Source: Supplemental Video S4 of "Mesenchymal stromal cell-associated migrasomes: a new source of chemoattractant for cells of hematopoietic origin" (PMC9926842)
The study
The authors culture plastic-adherent mesenchymal stromal cells (MSCs) from the bone marrow of healthy donors. They study retraction fibers, the thin membrane strands left when a cell migrates or pulls back its edge, and migrasomes, rounded vesicle-containing bulges (up to about 3 µm) that grow on such fibers. They examine what these structures contain and how blood-forming and leukemic cells respond to them.

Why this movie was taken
It is part of the description of the cytoskeleton. Living, untransfected MSCs on fibronectin-coated glass were stained for 4 h with SiR-Actin, a cell-permeable dye for F-actin (white). Imaging was by TIRF (100x objective, 250 nm penetration depth), so only signal close to the glass is seen. Single panel; white arrowheads were added by the authors to point to a retraction fiber. The clock at top right is in minutes and runs from 0 to 195 over 40 frames, about 5 min per frame; the methods state 1-min intervals, so the spacing is uncertain. Scale bar 10 µm.

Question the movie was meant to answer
How is F-actin distributed in the cell and its retraction fibers, and does this distribution change over time?

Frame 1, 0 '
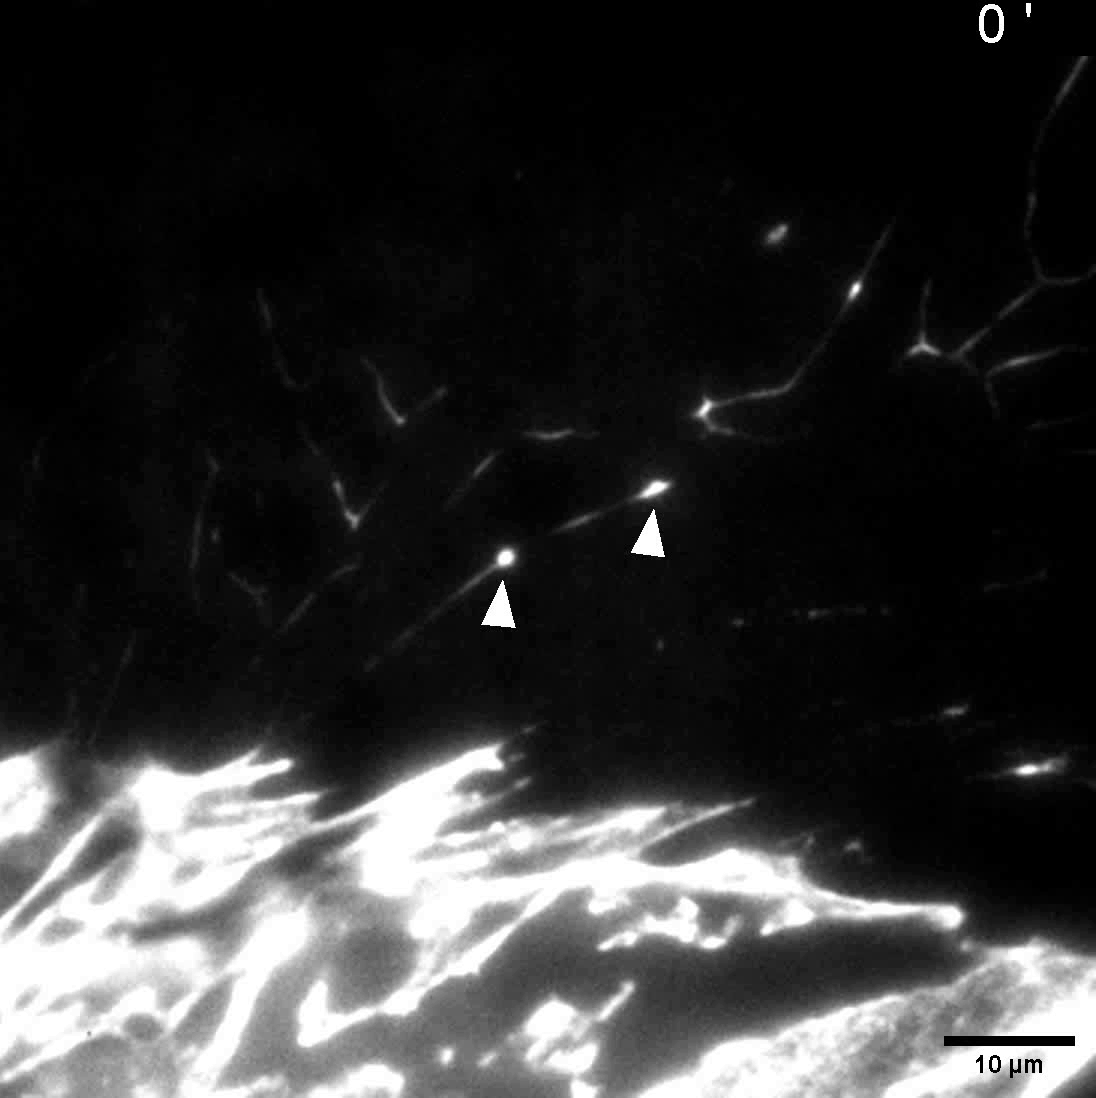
A mesenchymal stromal cell grips fibronectin through integrin adhesions, which anchor contractile actin-myosin bundles. When such a cell withdraws its edge, sites that fail to detach draw the membrane out into retraction fibers, and in other migrating cells migrasomes swell on these strands. The experiment asks whether F-actin in the strands is a fixed remnant or is still being redistributed. SiR-Actin reports filaments but, being jasplakinolide-derived, may also slow their turnover.

At the start, the cell has probably already retracted. Its margin, packed with thick F-actin bundles, ends in tapered spikes, and beyond it thin, weakly labelled strands lie on the glass for tens of micrometres. Several bend or fork at bright vertices, as expected if membrane under tension is pinned at discrete adhesions. A more evenly mottled area beside the margin may be a second cell.

Actin along the strands is uneven. The marked fiber carries two concentrated foci about 12 µm apart, one round and one spindle-shaped, joined to faint segments with a dark gap between them. The gap may lack filaments, or the strand may rise out of the TIRF layer there. The foci could be actin patches, adhesion sites or migrasomes; without a membrane marker, one frame cannot tell, nor show whether they move.

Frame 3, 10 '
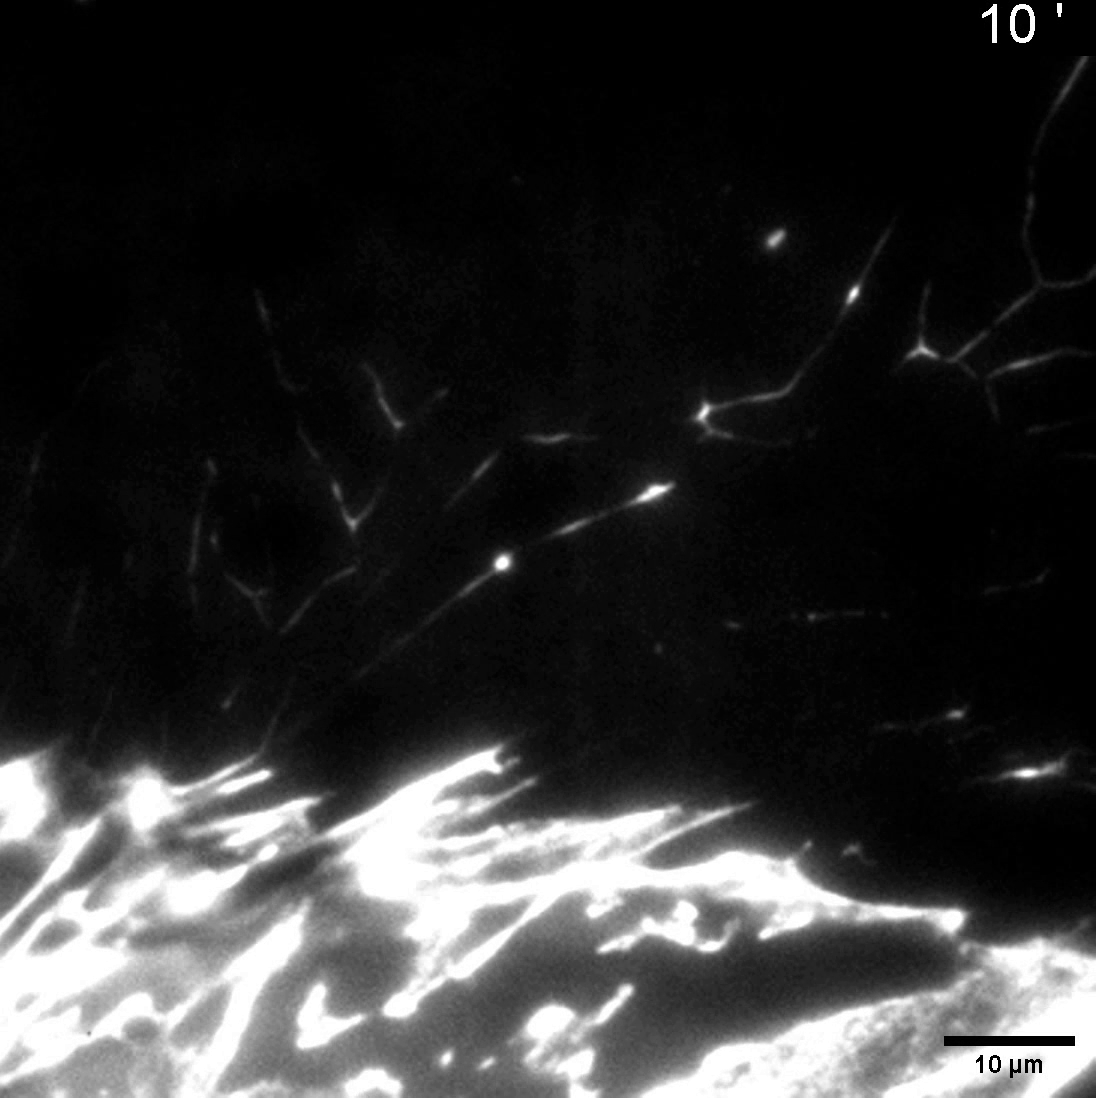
The cell already draws F-actin inward along some outlying strands while it pulls back part of its edge. Near the left margin, a faint segment about 5 µm long slides roughly 6 µm cellward until its leading end meets the edge, and below the branched fibers a short actin-rich spot moves about 2 µm toward the cell between 5 and 10 min. Myosin pulling or retrograde flow could do this, and so could a slipping strand. In the margin facing these fibers, the broad F-actin mass opens into narrower bundles with darker gaps, and one spike tip withdraws by roughly 2 µm, which fits contraction around persistent adhesions.

The vertices and both foci on the marked fiber keep their spacing, so these sites are probably held to the fibronectin. Between them F-actin shifts modestly: the spindle-shaped focus keeps its outer tip but fills in on its cellward side, and the segment joining it strengthens, while the stretch beside the round focus stays dark. Several other strands also look clearer, and the first frame is more heavily compressed, so better focus, dye uptake or image quality could contribute to these brightness changes, though not to the sliding. The foci's identity remains open.

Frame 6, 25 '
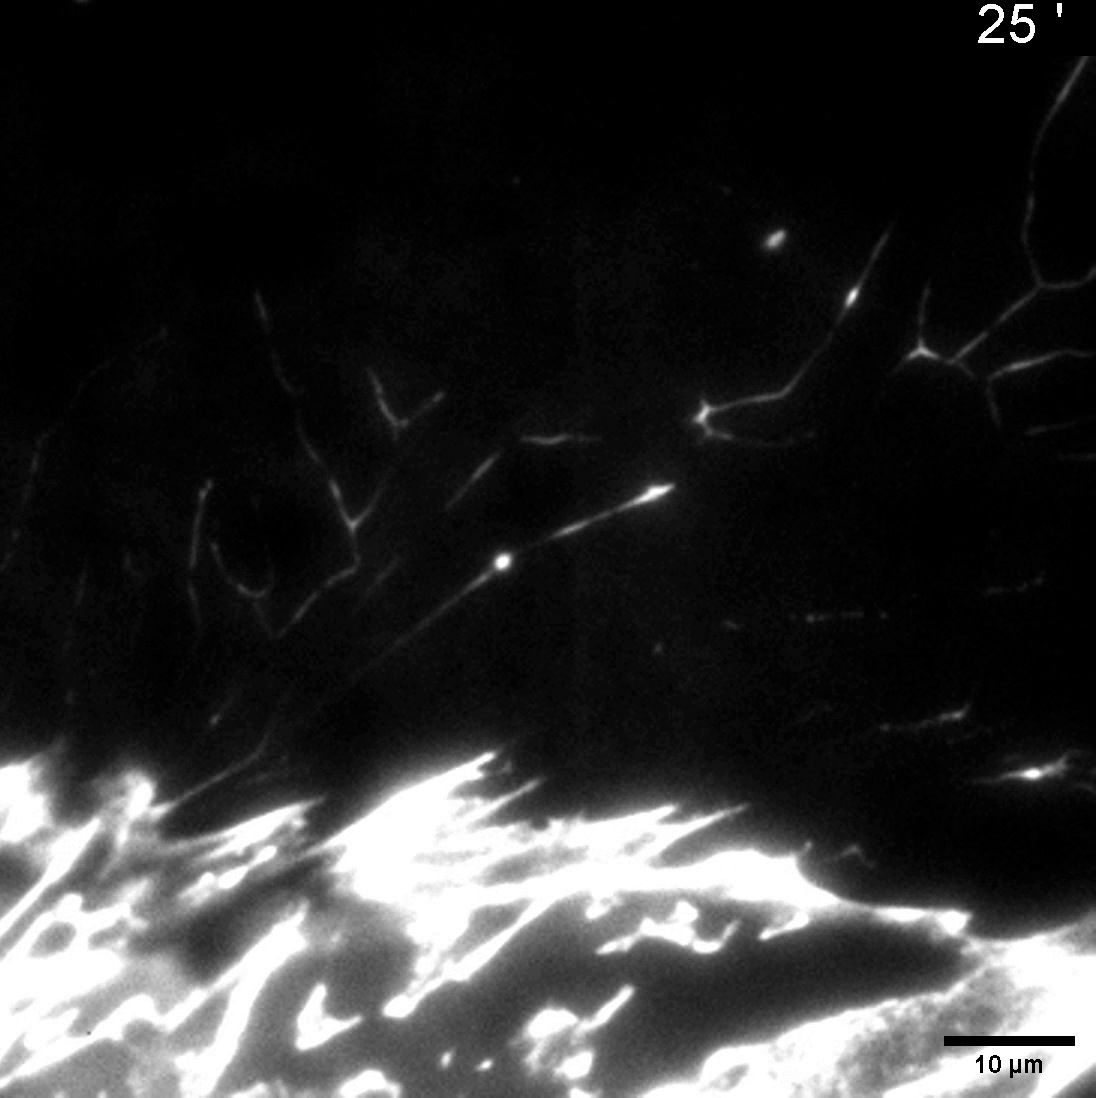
The cell turns part of its own edge into a new retraction fiber. Beside a shrinking F-actin mass at the margin, two spikes narrow by 15 min. By 20 min one has almost gone, while the other remains as a thin, kinked strand continuous with the faint fiber already outside. Its bend stays put while the cell side thins, as expected if an adhesion holds the membrane as contractile bundles withdraw or disassemble. A darker zone widens behind this edge, so actin there is probably being lost or lifting beyond TIRF reach.

Older fibers keep redistributing F-actin. Near the margin, the small actin spot pauses until 20 min and then shifts about 1.5 µm cellward, a faint segment farther left covers about 7 µm, and the actin bead at the outer end of a short strand moves about 2 µm inward by 25 min. Next to that strand, an isolated spot becomes joined to a small forked piece by 20 min, so filaments probably fill a link that was dark before. On the marked fiber both foci remain in place while the segment between them merges with the outer focus; the gap beside the round focus stays dark.

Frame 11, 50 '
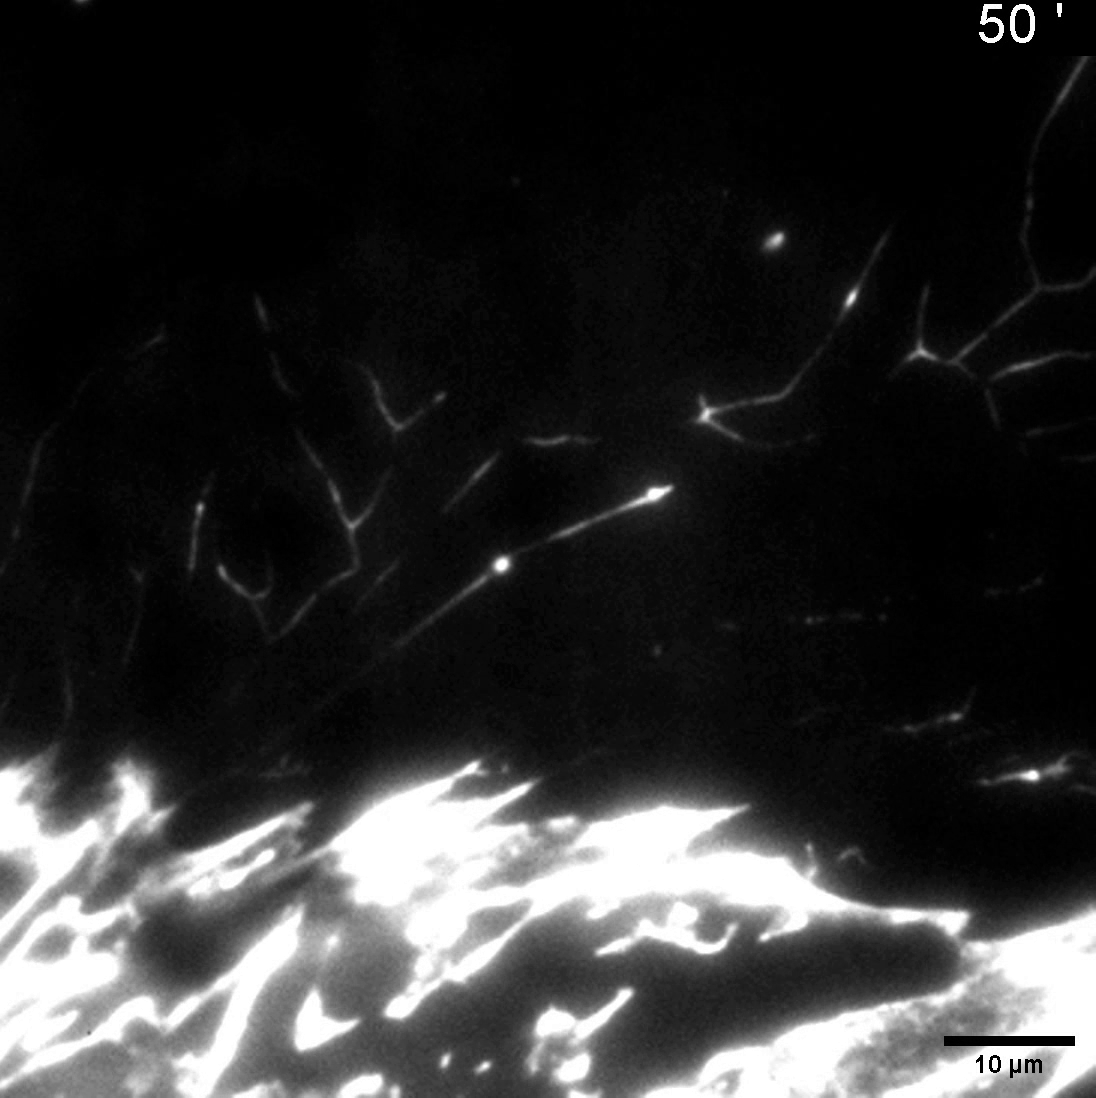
The cell draws whole lengths of F-actin out of its older fibers. From the short strand beside the forked fiber, the lower part separates after 25 min, slides about 3 µm by 35 min, then covers roughly 8 µm within one 5-min clock step to meet a spike tip at 40 min, while the upper part and its actin bead stay outside. Farther left, another segment travels about 8 µm cellward between 30 and 50 min. The small actin spot comes close to the margin by 30 min and is lost by 35 min. Such movement along existing tracks suggests myosin pulling or retrograde flow inside a membrane tube, although strands that slip free would also move cellward.

The strand newly pulled from the edge does not stay rich in actin: its kinked length fades almost completely by 30 min, through filament loss, release of an adhesion or lifting off the glass. The main edge retreats little, while the darker zone behind it deepens, so bundles near the glass are being reorganized more than the cell is moving. On the two-foci fiber both foci hold their places, the outer one broadens on its cellward side, and the stretch cellward of the round focus becomes clearer.

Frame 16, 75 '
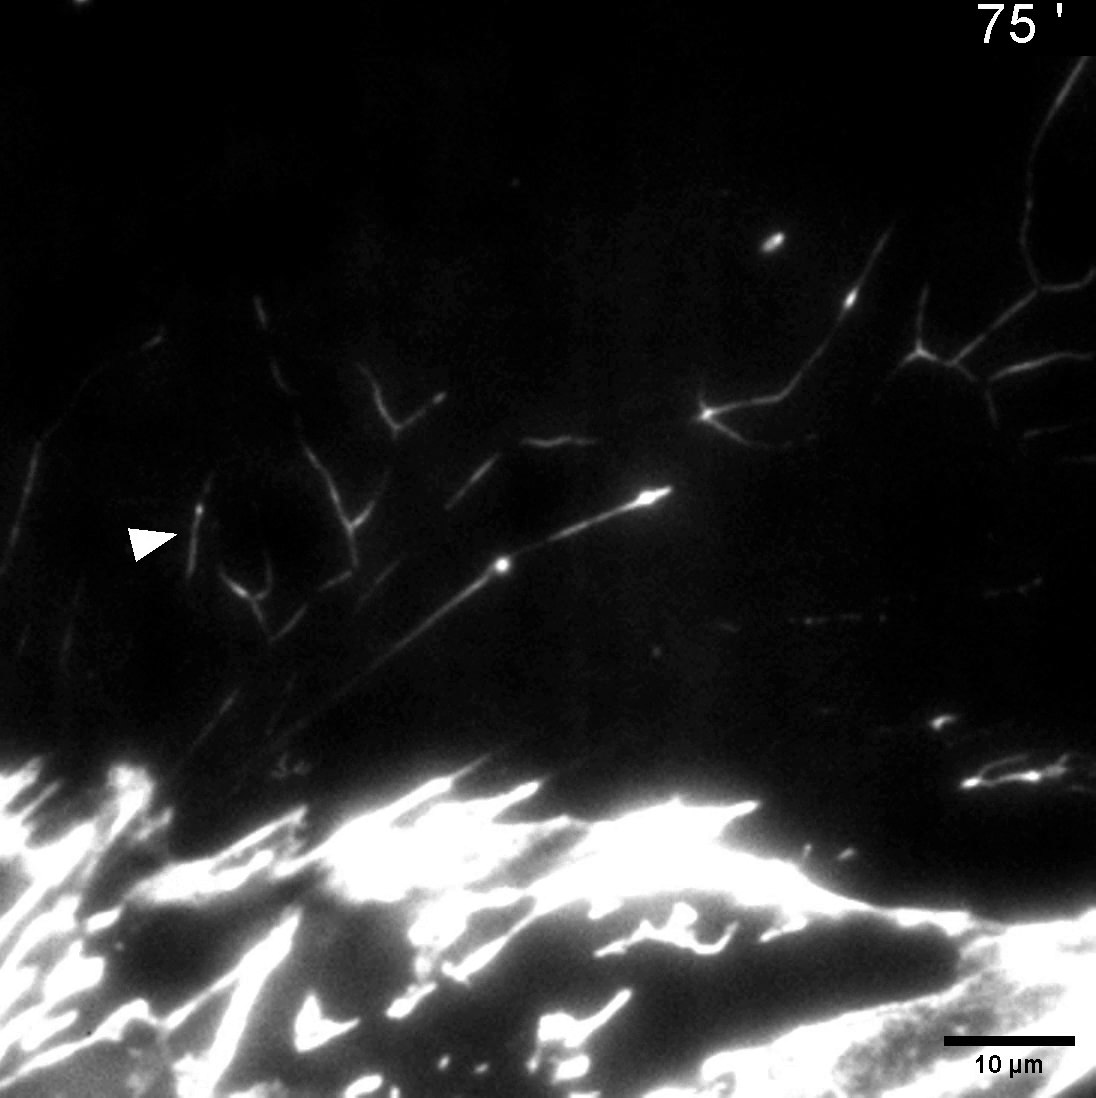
Actin keeps moving toward the cell along older fibers while the main attachment points stay in place. Near the left margin, one F-actin segment slides cellward by about 3 µm per 5-min step after 55 min and is gone by 70 min. From 65 min another leaves the cellward vertex of the forked fiber along the track used earlier by the small spot; it starts slowly and covers about 4 µm by 75 min, mostly in the last step, while a gap opens on the fiber behind it. This suggests filaments pulled by myosin or drawn in by retrograde flow, although a strand dipping successively into the TIRF layer could mimic it. On the two-foci fiber, actin extends faintly farther cellward and the middle of that stretch nearly doubles in brightness, while the round focus stays put.

The authors' arrowhead now marks a different, short strand, whose length and actin bead barely change. Near the right margin a faint strand alternates between an extended and a compact look, so its change is not lasting, and a neighbouring structure opens a second limb. There the mottled area, perhaps a second cell, fills the notch beside the pointed corner with F-actin by about 70 min. A spike at the main edge withdraws about 2 µm, leaving a thin fiber at its tip.

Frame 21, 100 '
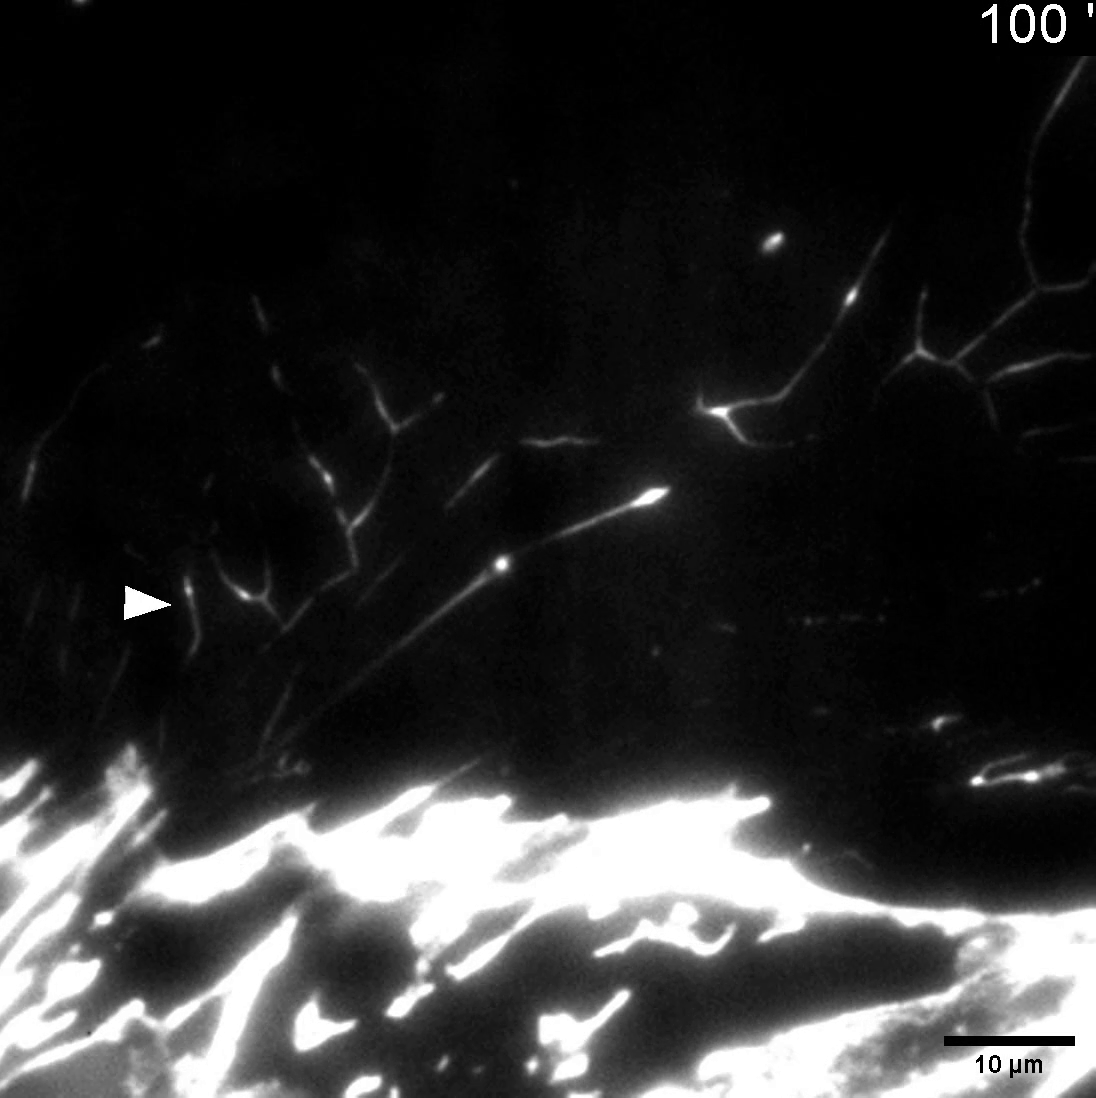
The strand the authors marked now travels: its F-actin segment slides toward the cell. It holds still until about 85 min, then moves roughly 6 µm by 100 min, about half of it between 90 and 95 min. Its actin bead and roughly 7 µm length travel along, while the segment changes tilt and kinks as if following a bent track, the one by which an earlier segment left. This suggests a filament bundle pulled through an otherwise unseen membrane tube, although the whole strand may have slipped after an adhesion released. The segment that earlier left the forked fiber reaches the margin and is no longer distinguishable by 85 min, so its actin may rejoin the cell.

Elsewhere F-actin condenses without leaving. On one arm of the outer fork it breaks from the vertex by 95 min and gathers toward a bright focus. The body of the outer focus on the two-foci fiber splits from a small knob at its tip until 90 min and merges with it again by 95 min, while the inner stretch becomes faintly visible nearly to the margin. One bright vertex farther out shifts about 1 µm as two branches appear to zip together, probably under tension. One spike withdraws about 2 µm.

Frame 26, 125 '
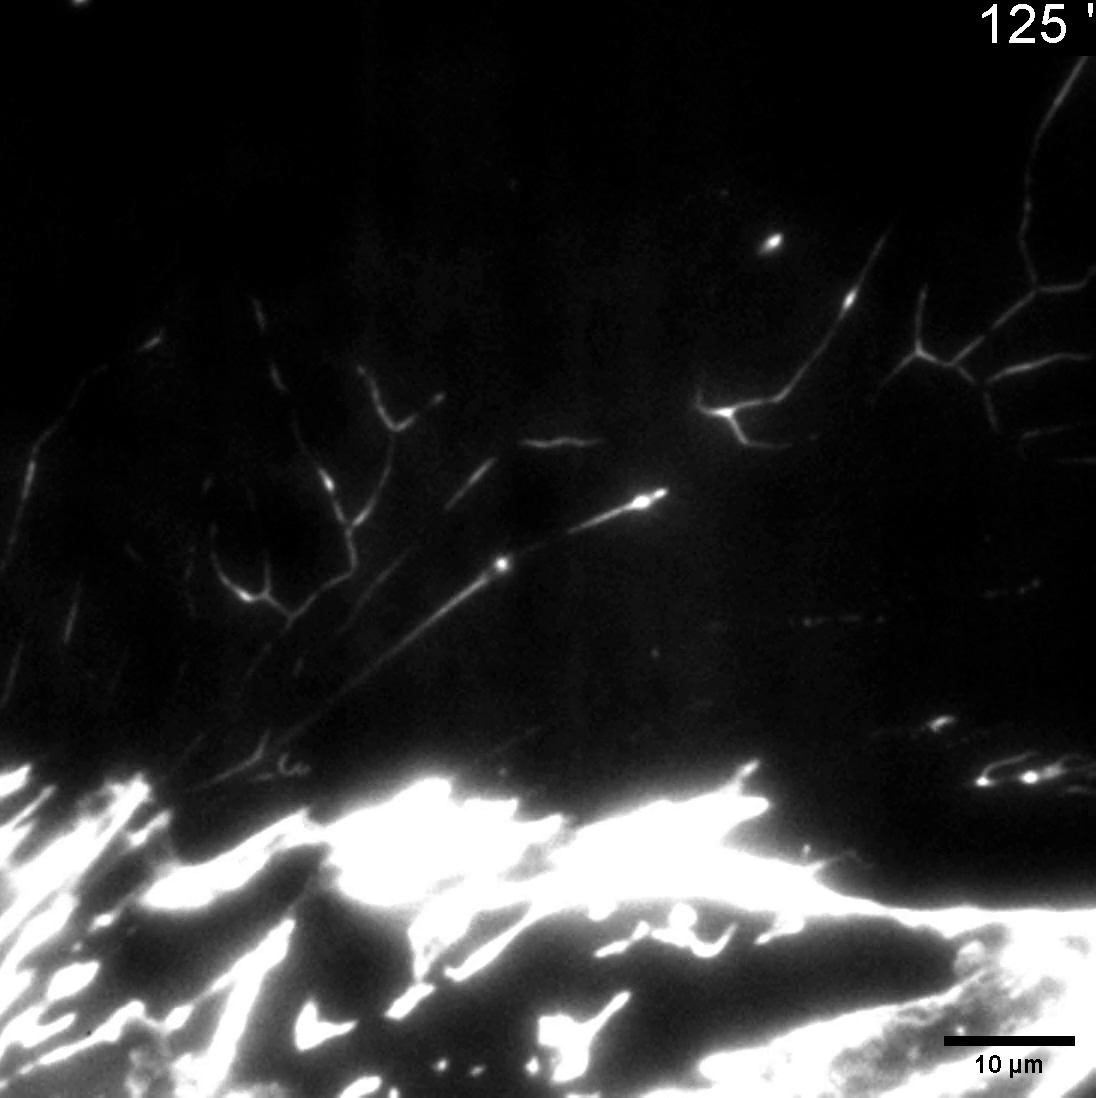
The cell draws the marked F-actin segment all the way to its margin. The segment travels 4–5 µm per 5-min clock step, follows a bent track and meets a spike tip at about 115 min, then can no longer be distinguished. Its sustained approach favours active pulling, by myosin or retrograde flow, over passive recoil, though slippage of the whole strand remains possible. By 125 min faint F-actin is visible again in the track it left, which suggests that a membrane tube remains there. A second segment near the margin slides cellward and has turned along the edge by 125 min, and a smaller one again leaves the vertex of the forked fiber, covering about 8 µm between 105 and 125 min on the route used earlier.

On the two-foci fiber, the round focus stays anchored but actin beyond it gathers the other way: the intermediate segment loses its inner part, the gap beside the round focus widens from about 3 to 5 µm, and actin rises next to the outer focus. That focus splits again into a main body about 1 µm cellward and a small knob at the tip, so the whole spindle is not a fixed adhesion. Late on, a spike extends 2–3 µm outward from the main edge, so the cell also protrudes locally.

